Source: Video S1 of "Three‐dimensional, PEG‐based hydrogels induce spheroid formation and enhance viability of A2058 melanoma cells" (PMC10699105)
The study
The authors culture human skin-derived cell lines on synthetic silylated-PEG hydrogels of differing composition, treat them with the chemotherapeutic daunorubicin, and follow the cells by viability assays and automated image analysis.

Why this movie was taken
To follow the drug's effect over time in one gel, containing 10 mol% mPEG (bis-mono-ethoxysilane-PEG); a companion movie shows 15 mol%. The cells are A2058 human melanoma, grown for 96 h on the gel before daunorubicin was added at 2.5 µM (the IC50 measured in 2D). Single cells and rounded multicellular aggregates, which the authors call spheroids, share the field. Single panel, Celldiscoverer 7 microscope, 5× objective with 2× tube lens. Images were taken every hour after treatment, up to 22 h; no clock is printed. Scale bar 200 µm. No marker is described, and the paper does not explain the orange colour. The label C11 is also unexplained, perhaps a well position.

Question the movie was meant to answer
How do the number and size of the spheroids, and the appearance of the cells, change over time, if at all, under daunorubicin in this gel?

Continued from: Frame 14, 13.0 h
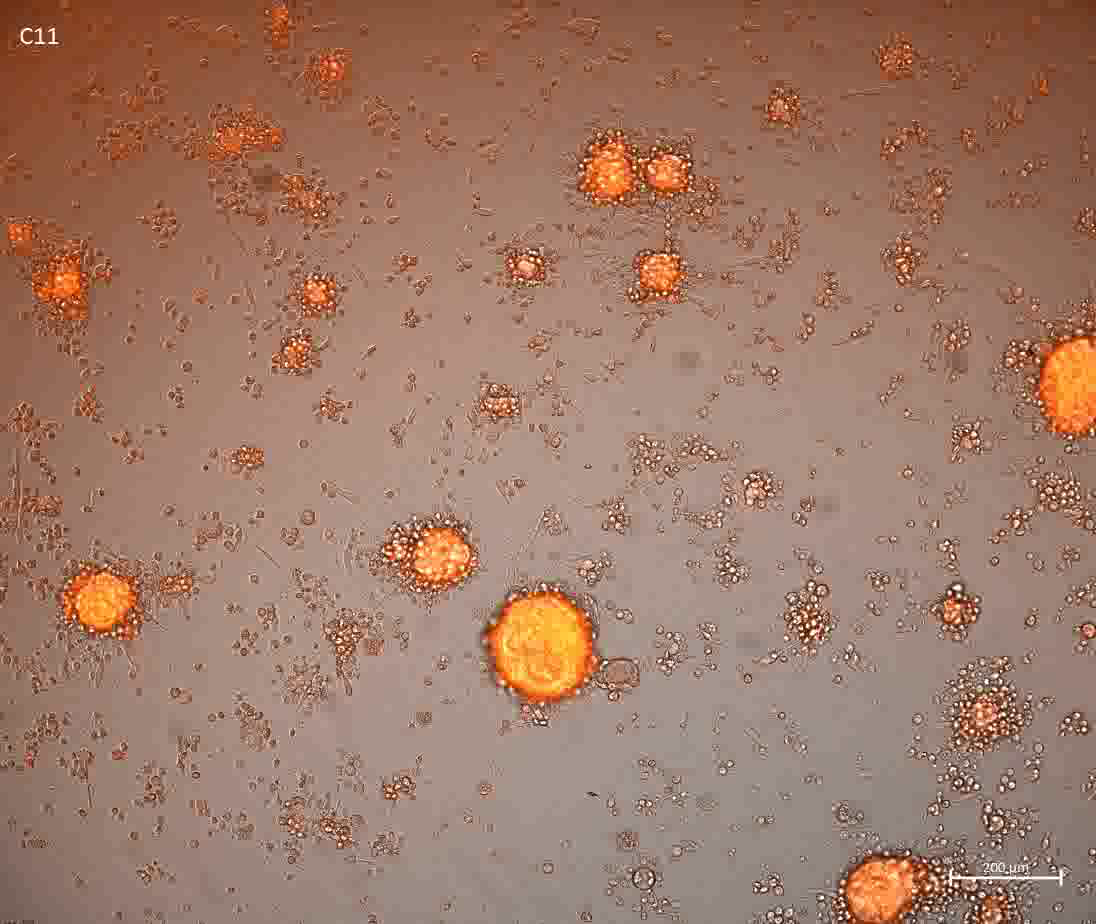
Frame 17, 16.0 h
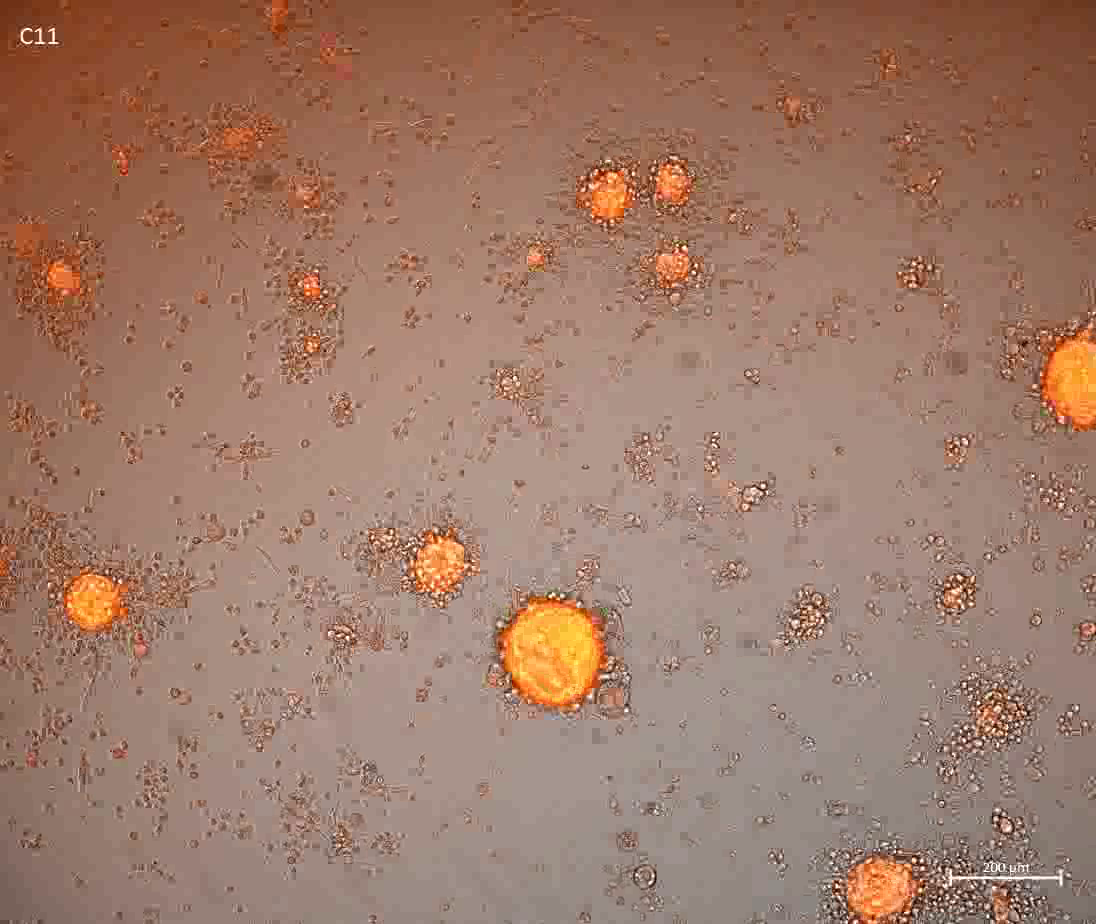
The loss of cohesion is spreading from small aggregates to mid-sized spheroids, which shed from the outside inward. The small spheroid left of the upper pair shrinks stepwise to a core about half as wide, with loose round cells around it. The core of the spheroid near the lower left margin narrows from about 120 to 110 µm as its halo widens. Weakening cell-cell adhesion and apoptotic rounding of surface cells would both do this, and sinking or defocused cells could contribute to the halos.

Links between aggregates fail too. The column below the upper pair is gone by 14 h, and the pair then separates. The collar I described as joining the spheroid above the largest one draws away as a loose cluster, so it was never incorporated.

The largest spheroid shifts slightly and becomes more beaded at its margin, perhaps early surface loosening, but stays near 200 µm. Its tint remains as strong in the middle as near the edge, so its resistance probably lies in how its cells bind or respond rather than in missing drug, and brightfield cannot show that the core is alive.

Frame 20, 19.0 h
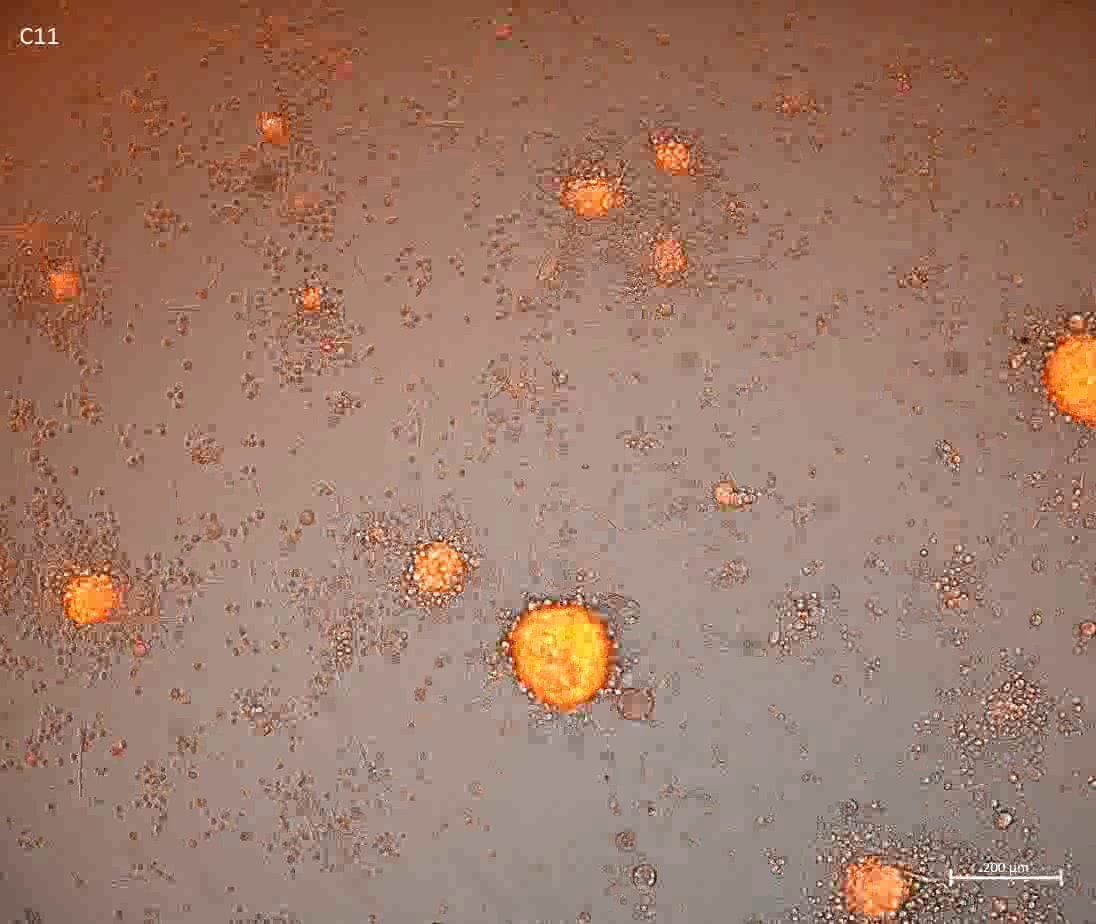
Small aggregates are coming apart completely, while the largest spheroid holds. In the loose spheroid above the lower-right corner, the tinted core disperses until mainly scattered round cells remain by 19 h. The two clusters between it and the largest spheroid also open up. Failing cadherin contacts and apoptosis after DNA damage could both do this; sinking or defocus may exaggerate it.

The same fate reaches the weakest aggregates elsewhere. The small one left of the upper trio, already reduced to a narrow core at 16 h, loses that core by 18 h and leaves only a faint patch among loose cells. A cluster right of centre that was compact at 13 h dwindles to a smooth tinted body with a few round cells beside it.

The upper pair keeps separating, to about 160 µm between centres, and its left member becomes irregular, with loose cells piled along its top. The largest spheroid stays near 190 µm without further obvious shedding, so the beading at 16 h has not become erosion. The large smooth body now stands slightly away from its flank, perhaps through weakened attachment.

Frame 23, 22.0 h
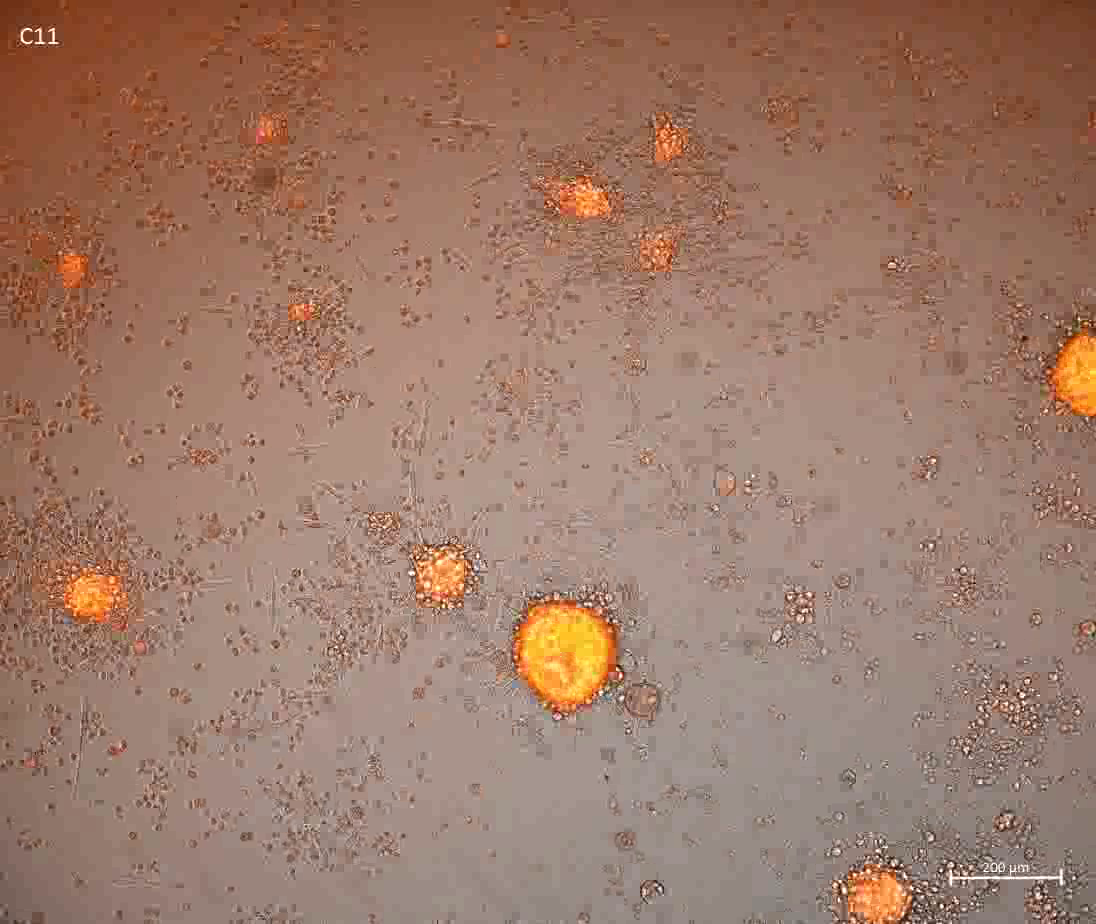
The small and mid-sized aggregates are still losing cohesion at the end of the movie, while the largest spheroid keeps its form. All three upper spheroids become ragged, with loose cells spread between them, and the upper pair's centres now lie nearly 200 µm apart. The small aggregate left of them dwindles to a fragment within a wide halo, and the remnant right of centre is down to one tinted body and a few separate cells. Loss of cadherin contacts and apoptosis after topoisomerase II damage remain the likeliest causes, though defocus may contribute.

Cohesion is not abolished: a loose cluster right of the largest spheroid still holds a knot of round cells at 22 h. The largest spheroid stays near 190 µm with a well-defined edge, and the one at the right margin loses mainly surface cells, as far as its visible part shows. Over 22 h, compaction thus gives way to size-dependent erosion. The largest spheroid has been tinted to its core since about 4 h, so stronger packing or a slower response explains its survival as a mass better than slow drug entry does. Brightfield cannot establish viability, nor, without an untreated control, that daunorubicin is the cause.

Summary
A2058 cells on this weakly adhesive PEG gel balance traction on the gel against cohesion with each other. At 0 h spindle networks coexisted with about a dozen spheroids. From 1 to 6 h the cords retracted, broke and balled up, so cohesion won. Spheroids took in neighbouring cells, a pair at the right margin apparently fused, and loose clusters formed new aggregates. Over the same hours every spheroid took on a deepening tint, which began at the rim of the largest and filled its core by about 4 h. By 8 h spreading was failing widely and more separate cells were small and round, though some aggregation continued. From about 11–13 h cohesion failed too: small aggregates dispersed, then mid-sized spheroids shed round cells from their surfaces. By 22 h the three upper spheroids were ragged, while the largest kept a clear edge near 190 µm.

Daunorubicin blocks topoisomerase II and breaks DNA, so delayed apoptosis with loss of contacts is the likeliest cause of the later phase. The early contraction probably reflects ordinary aggregation, dosing disturbance or early stress.

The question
The movie answers this partly. Spheroid number does not simply fall: new compact aggregates appear by 4 h, although fusion removes some, and then many small ones disperse from 13 to 22 h. Size rises slightly, then falls in some: the spheroid near the lower left margin goes from about 120 µm at 2 h to 130 at 8–10 h and 103 at 22 h, whereas the largest stays between 190 and 200. Cells go from long spindles (0 h) to shorter, rounder forms (8 h) and mostly scattered round cells (16 and 22 h). The sequence is clear. Exact counts and fine cell texture are not, because spheroids drift, leave the field and blur, and compression erases detail from about 7 h. Without a viability marker or untreated control, neither death nor drug causation is shown; the companion movie is also drug-treated.

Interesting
1. Early spheroid growth comes at least partly from recruitment and fusion (0–8 h), so size alone could misreport proliferation under drug. I am fairly sure of the recruitment. Mixing two labelled populations, with and without a myosin or division inhibitor and with untreated gels, would test it.

2. The tint probably reports daunorubicin entering from outside. In the largest spheroid it is stronger at the rim than the centre at 1–2 h and even by 4 h, and the largest spheroid in the companion gel behaves the same way. In single leukaemia cells daunorubicin fluorescence approaches its plateau in well under an hour (PMC13108144), so hours to fill a spheroid suggest delay by tissue depth. I am fairly sure of the order, less of the cause, because the image saturates by about 4–6 h and is a projection. Confocal spectral imaging with a no-drug control would decide.

3. Erosion runs from the outside inward and spares the largest spheroid, yet its core was tinted hours before smaller ones fell apart, so simple drug exclusion is unlikely. In the companion gel, spheroids above about 115 µm mostly keep their width to 22 h, while one that peaks near 100 µm shrinks to about 57. Packing and adhesion are known to affect anthracycline penetration in other tumour tissue (PMC3407510), and could also hold a damaged spheroid together; quiescence is another possibility. I am moderately sure of the pattern, unsure of the cause. Imaging γH2AX, cleaved caspase-3 and cadherin across spheroid sizes would separate them.

4. The smooth 60–70 µm body loses its strong tint abruptly between 4 and 5 h, while the spheroid beside it stays tinted, and persists to 22 h with its rim. It could be a polyploid giant cell, a cyst or a dying body releasing drug; I am unsure. Nuclear and membrane dyes would tell.

